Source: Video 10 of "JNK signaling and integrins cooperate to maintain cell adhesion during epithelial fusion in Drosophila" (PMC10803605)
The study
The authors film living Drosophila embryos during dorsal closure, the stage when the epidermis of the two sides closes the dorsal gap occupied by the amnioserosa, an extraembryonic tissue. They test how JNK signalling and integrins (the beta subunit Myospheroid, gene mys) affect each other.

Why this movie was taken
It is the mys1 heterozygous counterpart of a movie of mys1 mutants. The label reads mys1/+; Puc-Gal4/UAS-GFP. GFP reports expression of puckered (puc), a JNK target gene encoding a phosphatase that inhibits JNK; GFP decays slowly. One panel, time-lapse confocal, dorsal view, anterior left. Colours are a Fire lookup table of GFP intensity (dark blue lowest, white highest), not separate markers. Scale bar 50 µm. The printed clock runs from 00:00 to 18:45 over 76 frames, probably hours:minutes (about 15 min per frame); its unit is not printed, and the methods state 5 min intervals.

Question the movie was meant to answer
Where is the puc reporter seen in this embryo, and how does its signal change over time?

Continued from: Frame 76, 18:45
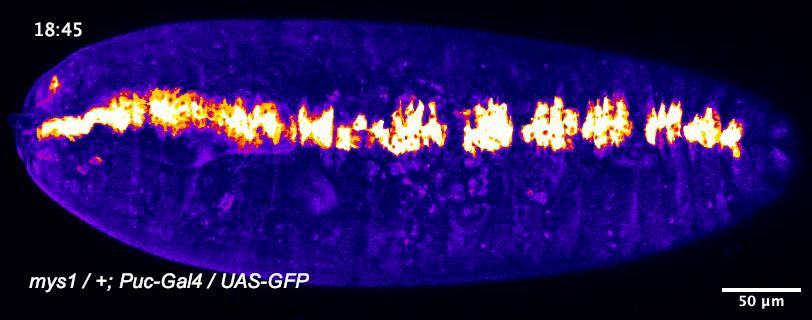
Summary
The dorsal epidermis closes over the amnioserosa, probably by amnioserosa contraction, actin-cable tension and zipping from both canthi, though none of these forces is labelled. The gap measures about 220 by 90 µm at 00:00 and 40 by 15 µm by 04:45, and is sealed at 05:15. JNK is known to act in leading-edge cells, inducing dpp and puc; Puc then restrains JNK. The puc reporter follows these cells from a thin, uneven margin into the fused midline, and its strongly labelled area roughly doubles again between sealing and 10:30. Head involution carries labelled epidermis forward, slowing sharply after about 07:30 and nearly stopping by 11:15. From about 11:15 the trunk rolls back and forth, bends and twitches, probably through muscle contraction. The midline is distorted but recovers each time, and the movements weaken late in the movie. One normal mys copy therefore sufficed in this embryo for closure and for more than 13 hours of seam integrity. The reporter's late flicker fits tissue motion and tilting, not rapid changes in expression: the anterior band tends to dim when the trunk turns toward the broader flank and recover when it turns back.

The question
The movie answers location clearly and change over time partly. At 00:00 the puc reporter outlines the leading edge, strongest along it at the canthi, with a small brighter spot near the tail and a weaker patch in the head. It brightens along both flanks from about 00:45 and keeps rising in the seam for about five hours after closure at 05:15. It nearly levels off around 10:30; movement and a near-saturated display blur the later trend, with no clear rise or fall after about 13:00. By 11:15 it forms a long dorsal midline stripe, broken into blocks toward the rear, and it stays there at 18:45 without spreading into the lateral epidermis. A small head remnant also persists. The amnioserosa stays weak until it is covered. Stable GFP, Gal4 delay and saturation hide when puc transcription or JNK activity falls. In the mys1 mutant counterpart (Movie 11) the amnioserosa separates from the epidermis and a hole opens by about 02:24 on its own clock, while the fused posterior seam stays bright. That embryo also carries LifeAct-YFP, so brightness cannot be compared directly.

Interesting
1. Seam cells go on brightening for about five hours after fusion, while the flank background falls. This could mean that puc transcription outlasts contact, or only that earlier GFP is still being made and maturing. The study's caption for its JNK sensor (Movie 8) says JNK activity goes off on closure, which favours a lagging reporter. I am sure of the brightening, unsure of its cause. A destabilised reporter or MS2-tagged puc transcripts, imaged without saturation, would separate these.

2. The fused midline resolves into repeated blocks with dark gaps, clearest by 11:15 toward the rear. The main posterior gaps recur about every 35 to 42 µm, several beside transverse flank lines, and this is close to the roughly 39 µm spacing of integrin-rich muscle attachments in the wild-type Mys-GFP embryo (Movie 6). A segmental repeat is therefore likely, but its cause is open: differences in puc expression, furrows, patchy Gal4 activity, or late-arriving cells, since ventral ectoderm cells are known to join the leading edge at segment boundaries during closure (PMC2882433). Engrailed and membrane markers would map the gaps, and endogenous puc transcripts would test Gal4 patchiness.

3. Repeated movement begins around 11:15, and neighbouring trunk regions move oppositely by 16:00 to 16:30. Working muscles and attachments in this heterozygote are likely, but not shown. Fast imaging of labelled muscles and tendon cells in wild-type, mys1/+ and mys1 embryos would test whether integrin dose affects contraction or attachment.

